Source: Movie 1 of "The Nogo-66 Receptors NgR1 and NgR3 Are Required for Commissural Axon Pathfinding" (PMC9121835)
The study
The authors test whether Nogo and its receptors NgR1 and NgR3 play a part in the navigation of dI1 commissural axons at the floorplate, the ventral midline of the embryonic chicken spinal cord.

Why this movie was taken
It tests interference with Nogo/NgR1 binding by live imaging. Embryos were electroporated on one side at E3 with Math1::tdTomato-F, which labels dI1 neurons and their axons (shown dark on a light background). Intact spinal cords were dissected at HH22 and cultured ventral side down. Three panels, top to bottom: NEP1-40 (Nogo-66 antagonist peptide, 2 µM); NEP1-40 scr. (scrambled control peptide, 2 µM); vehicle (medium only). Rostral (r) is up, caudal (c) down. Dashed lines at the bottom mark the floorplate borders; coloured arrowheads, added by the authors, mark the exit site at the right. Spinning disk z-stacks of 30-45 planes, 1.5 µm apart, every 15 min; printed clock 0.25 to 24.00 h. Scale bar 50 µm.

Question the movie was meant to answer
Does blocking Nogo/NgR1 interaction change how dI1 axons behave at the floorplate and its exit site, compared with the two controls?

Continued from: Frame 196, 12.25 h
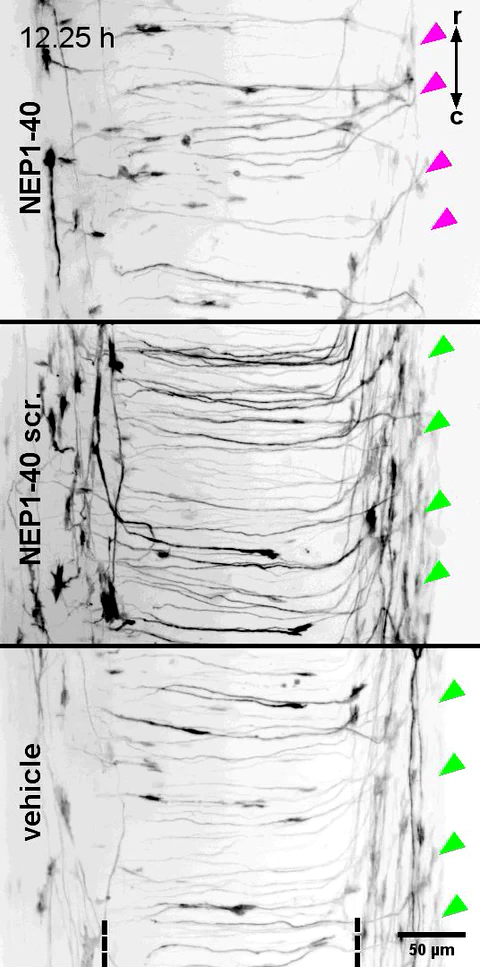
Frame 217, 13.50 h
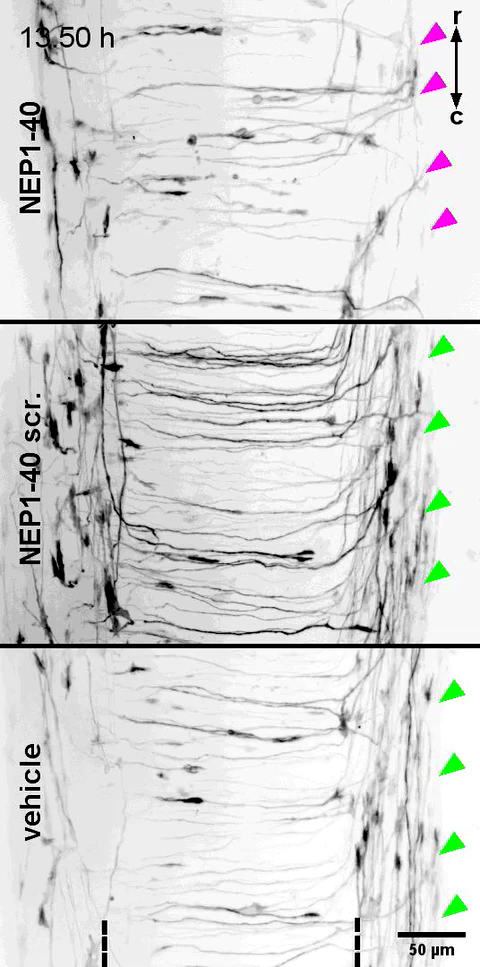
Commitment at the contralateral border is not one-way. The prominent scrambled-control growth cone, which had just slimmed, splays again into a star by 12.75 h, then slims and continues, gaining about 35 µm overall. A caudal scrambled-control axon tilts rostrally inside the floorplate until 12.75 h, then swings back toward the exit, leaving a kink. As in the earlier NEP1-40 axon, the tilt was transient, probably because one side's cytoskeleton was favoured only briefly.

In vehicle, the two neighbouring growth cones turn and climb out of view. A follower reaches the border and splays by 13.25 h, near where the first two turned.

Under NEP1-40, the growth cone near the border stays broad and creeps only about 15-20 µm outward and slightly caudally, along the shaft of the axon that turned caudally before it. It is now a stronger candidate for prolonged sampling, perhaps held by that contact. The rostral thick axon's tip looks slimmer and points rostrally, and a climbing growth cone gains about 40 µm, so rostral growth persists. Another growth cone reaches the border beside the still-arching caudal axon and broadens.

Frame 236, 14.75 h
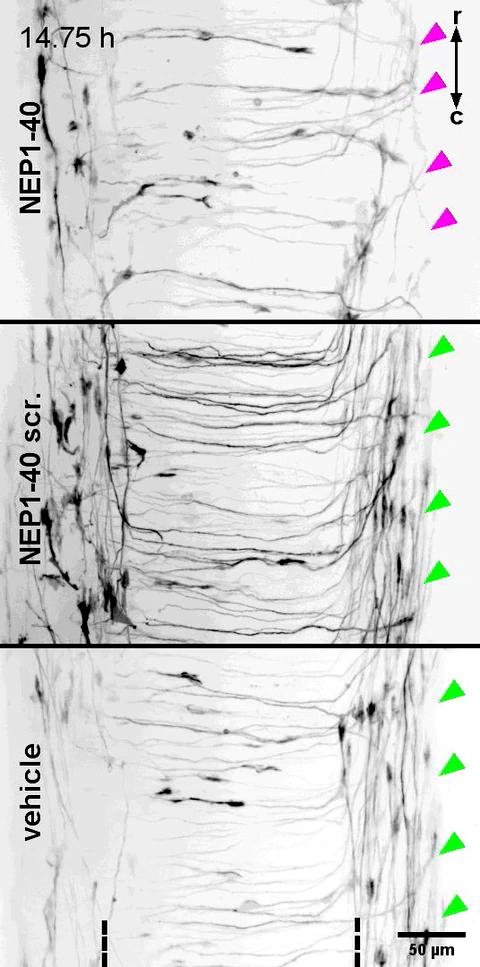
Growth cones climbing along the entry border can still turn into the floorplate, and they do so with the Nogo/NgR1 block as well as without it. Under NEP1-40, one climbs until about 14 h, then bends contralaterally, leaving an oblique shaft; a second, more caudal one enters after a similar climb. In the scrambled control, a growth cone leaves the climbing bundle at about 14.25 h and gains roughly 25-30 µm inward in half an hour, while a broad neighbour hardly advances. For these axons, longitudinal growth is not a failure to cross; it may be a search for a place to enter.

At the NEP1-40 exit, the broad growth cone has now lingered about 3 h, creeping some 15 µm outward and caudally. A climbing axon reaches it, so its newest processes cannot be assigned. The kinked scrambled-control growth cone also runs about 35 µm past the border without turning by 14.5 h, so controls can overshoot. In vehicle, the border follower shifts about 20 µm outward and slightly rostrally, while another climbs past the turning site. Midline tips gain about 40-60 µm in all cords, though one forked NEP1-40 tip manages only about 15-20 µm.

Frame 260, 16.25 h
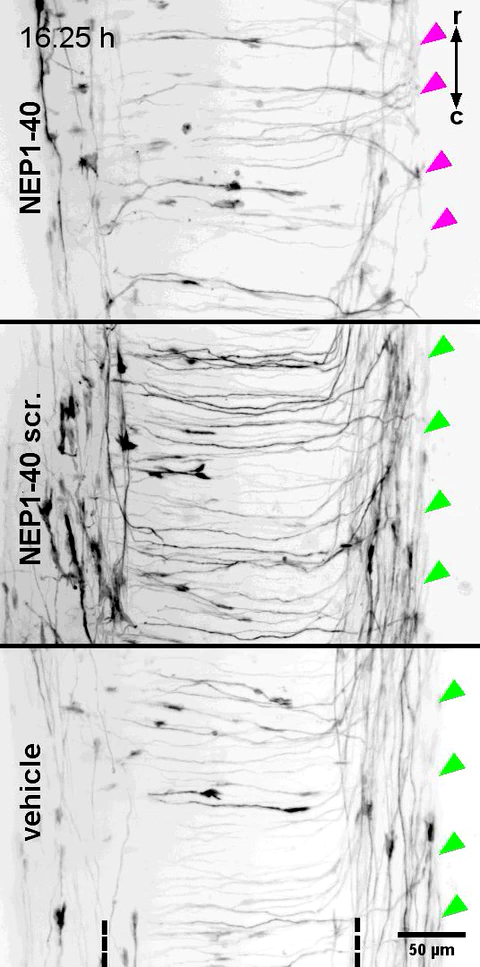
Exit behaviour under NEP1-40 yields a further caudal turn. The growth cone that had lingered at the contralateral border advances about 25 µm outward and caudally by 15.25 h, then almost stops there. Its shaft forms a smooth caudal arc with a broad tip, close to the course of the axon that turned caudally before it, so this looks less like sampling in place. Following that axon by contact is one plausible cause, weakened reading of exit cues another; after Fzd3 silencing, axons were also seen to follow a first one that had turned caudally [PMC8248161]. The tip could still reorient.

Crossing itself continues: one NEP1-40 tip gains nearly 70 µm, another broadens just before the exit at 15.25 h yet reaches the border by 16.25 h, and the second entry-side climber advances about 45 µm into the floorplate.

In the scrambled control, a thick follower reaches the border and slants rostrally. Growth cones enter in succession from one site, while a broad one stays at the entry border. In vehicle, the growth cone cluster at the turning site splays until 15.5 h and is gone by 16 h, probably having climbed rostrally out of view. Vehicle midline tips gain about 35-70 µm.

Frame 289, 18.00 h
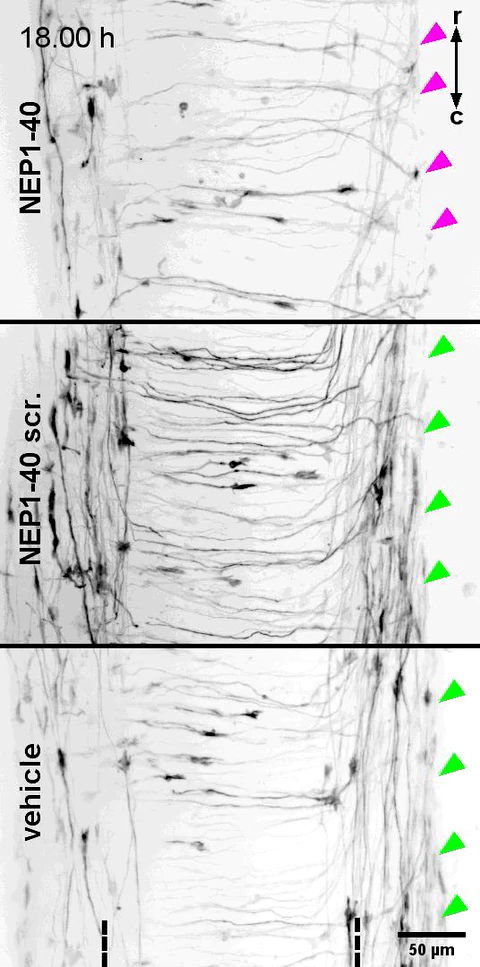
Growth cones in vehicle use the exit in succession. One reaches the contralateral border by about 16.75 h and lingers for roughly half an hour or more before climbing rostrally. Its follower gains about 90 µm and splays at nearly the same place by 17.75 h. A shared turning site suggests local exit cues, perhaps helped by contact with the earlier axon.

Under NEP1-40, the caudally arched growth cone stays almost fixed beyond the border through 18 h, strengthening it as a candidate stall with abnormal direction. A more rostral growth cone passes the border and runs about 35 µm outward and 15 µm caudally by 18 h, without a rostral bend. Another reaches the border by about 17 h, spreads, and appears to drift about 20 µm outward and slightly caudally; its faintness makes this tentative. Crossing is not generally slowed: a caudal midline tip gains about 70 µm. An entry-side growth cone pauses, then climbs roughly 40 µm rostrally.

In the scrambled control, an apparent fork separates into individual growth cones. One advances about 75 µm while its neighbour hooks backward, then straightens forward after 17.25 h, gaining only about 20 µm. Midline hesitation therefore occurs without Nogo/NgR1 blockade.

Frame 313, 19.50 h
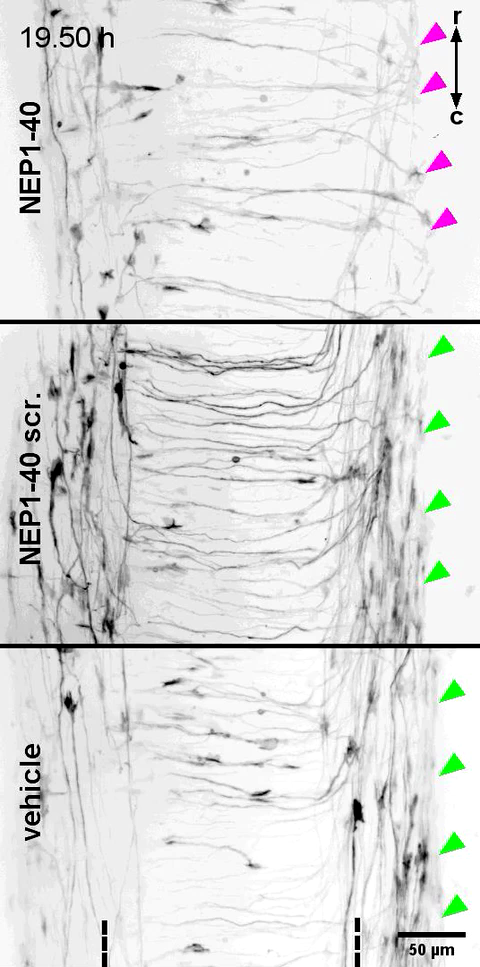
Growth cones at the vehicle exit complete the usual turn, while further NEP1-40 axons fail to show it. The NEP1-40 midline growth cone reaches the contralateral border, continues about 60 µm outward and arches some 20 µm caudally, so its rostral response looks weak or delayed; a follower reaches the border along nearly the same path. The faint growth cone that had spread at the border also appears to continue about 30 µm outward and as much caudally by 19 h. The older caudally arched growth cone remains almost fixed. Several axons now share one wrong direction, which makes a mis-turning effect more plausible.

In vehicle, the splayed follower slims after about 18.5 h and climbs roughly 35 µm, leaving a smooth bend; another growth cone climbs about 70 µm along the border. A scrambled-control growth cone, however, stays splayed at the border for about an hour, and the one that had hooked backward becomes an immobile round bulb, so it has probably stopped growing.

Entry works with or without the block: a NEP1-40 growth cone waits, then elongates about 30 µm into the floorplate by 19.5 h. In the scrambled control, one climber turns inward beside an earlier axon, whereas the long-waiting broad one resumes climbing.

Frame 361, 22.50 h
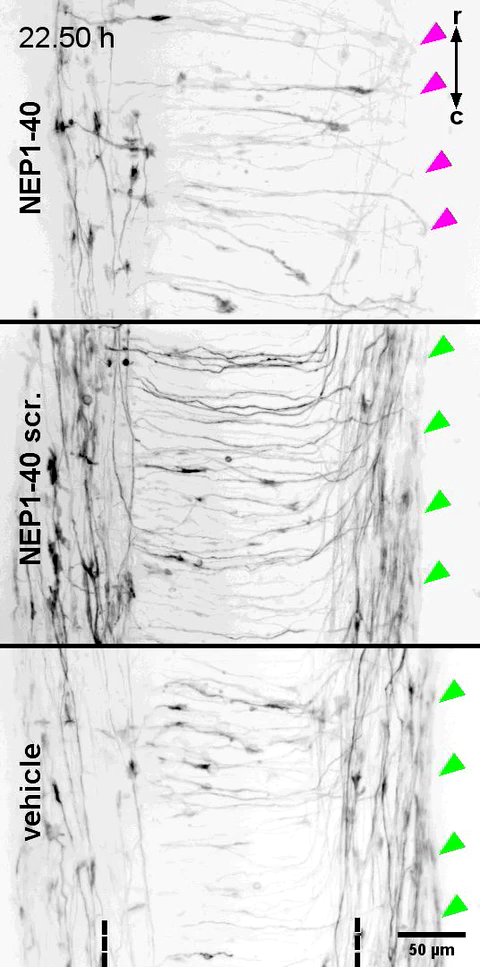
NEP1-40 growth cones keep crossing, but followers now repeat their predecessors' caudal course. The growth cone trailing the arched axon runs about 50 µm outward and 25 µm caudally along it by 20 h, and another from the border also arcs caudally by 20.25 h. Contact with earlier axons may spread one wrong choice. The older arch persists, while the outermost tips fade.

One NEP1-40 growth cone veers caudally inside the floorplate: after splaying before the midpoint it grows obliquely, about 70 µm across and 35 µm caudally in 3 h, without correcting. It might be reading rostrocaudal cues abnormally before exit, but a vehicle axon also drifted roughly 20 µm caudally before continuing across. Two other NEP1-40 growth cones advance about 145 µm each, nearly straight until one starts to slant caudally near the exit, so elongation is not generally impaired.

In the scrambled control, a growth cone in the entry half tilts about 20 µm rostrally until 21.5 h, then straightens contralaterally by 22 h, so wrong headings can be reversed, probably by restabilising the forward side. Another scrambled growth cone splays at the exit around 20-20.5 h and heads rostrally by 21 h. In vehicle, a turned growth cone climbs roughly 90 µm in 1.5 h.

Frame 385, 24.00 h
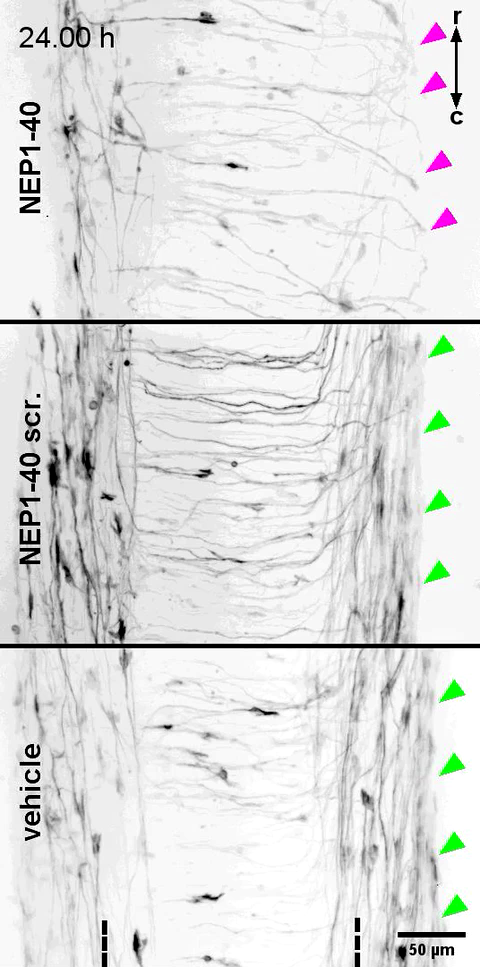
By the end, blocking Nogo/NgR1 seems to disturb how growth cones leave the floorplate more than how they cross it. The two NEP1-40 growth cones that had crossed side by side now both fail to turn rostrally: one passes the contralateral border before 23 h and the other just after, and each arcs about 50 µm outward and 40-50 µm caudally by 24 h. The axon already veering inside the floorplate drifts another 20 µm caudally, meets the shaft of an older axon, then slows, broad, just short of the marked exit; the older caudal arches persist. Another splays at the border and fades, undecided. Yet an entry-side growth cone advances about 60 µm inward, matching a vehicle tip, so elongation is preserved.

Hesitation alone is not specific: a scrambled-control growth cone gains only 15 µm, a vehicle one curls in mid-floorplate, and another vehicle one stays splayed near the exit for about an hour. A turned vehicle growth cone still climbs roughly 45 µm in 45 min.

The movie therefore supports weakened rostrocaudal choice at the exit, probably from impaired cue reading and perhaps spread by contact between axons, but in few axons and alongside normal NEP1-40 turns.

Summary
DI1 axons grow to the floorplate, cross it, and then choose a longitudinal direction at the contralateral border. Math1-driven membrane tdTomato shows unsynchronised crossing from 0.25 h. By 1.75-5.75 h, control growth cones reach the exit, broaden or extend processes both ways, and mostly commit rostrally within minutes to over 2 h. Probably one process is stabilised while the others collapse. Followers repeat this, and by 9.75-14.75 h many axons run longitudinally beyond the control exits.

NEP1-40 axons enter and elongate at rates overlapping the controls, and several turn rostrally by 7 h, the clearest at 5.75 h. From 6.75 h, others linger at the exit, and one turns late, after more than 3 h. One arches caudally by 9 h, another turns caudally at 10.25-11.75 h, and a third follows its course by 15.25 h and stalls. Between 18 and 24 h, one axon veers caudally inside the floorplate and several more arc caudally beyond it, some along a predecessor. At 24 h, control commissures remain mostly parallel with rostral bends, whereas several NEP1-40 axons run obliquely caudally.

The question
Largely yes, in a minority of axons early and most visible late. Blocking Nogo/NgR1 appears to weaken orderly exit and rostral choice without preventing entry, crossing or turning. The 5.75 h frame shows a NEP1-40 axon with a smooth rostral bend; 11.5 and 16.25 h show caudally directed axons; 24 h shows the clearest contrast. Of the slanted fibre signal beyond the exit, the caudally slanted share rises under NEP1-40 from about 0.3-0.4 (3-18 h) to 0.58 (21-24 h), against 0.15 with scrambled peptide and 0.26 with vehicle. In untreated cords cultured this way, 98% of axons turn rostrally and 2% caudally [PMC8248161]. The study's close-up movie of NEP1-40-treated axons, in a more densely labelled field, also shows sustained caudal turns and failures to turn, so sparse labelling is unlikely to explain them.

Controls also paused for up to about 2.5 h, forked, misrouted and overshot, so the evidence is sustained wrong direction rather than hesitation alone. One cord per condition here, axons that are not independent when they follow each other, and fading or overlapping tips limit confidence. The movie cannot show receptor occupancy or separate NgR1 from other possible NEP1-40 targets.

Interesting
1. Growth cones climb along the entry border, and some later turn into the floorplate, with or without the block (clearest at 14.75 h). An ipsilateral dI1 population is known on this route [PMC8248161]; those that turn in may instead be searching for permissive entry sites. The behaviour is certain, the identity of each axon is not. Sparse labelling with dI1 subtype markers could decide.

2. Caudal choice under NEP1-40 may spread by contact. A growth cone lingers over, then follows, an axon that turned caudally at 10.25-11.75 h, and around 20 h another tracks its predecessor's arc. I am fairly sure of the shared paths; whether contact or a shared cue defect causes them is a guess. Sparse blockade in single dI1 neurons among normal ones could separate these.

3. The commissure narrows: in the scrambled control, the entry-side longitudinal axons and the exit bends each move inward by roughly 20 µm between 5.75 and 24 h, and exit bends also shift inward in vehicle and NEP1-40. The floorplate may contract, or axons may straighten under tension. Moderately sure, since culture flattening could contribute. Floorplate membrane labelling and laser cutting of axons could separate these.

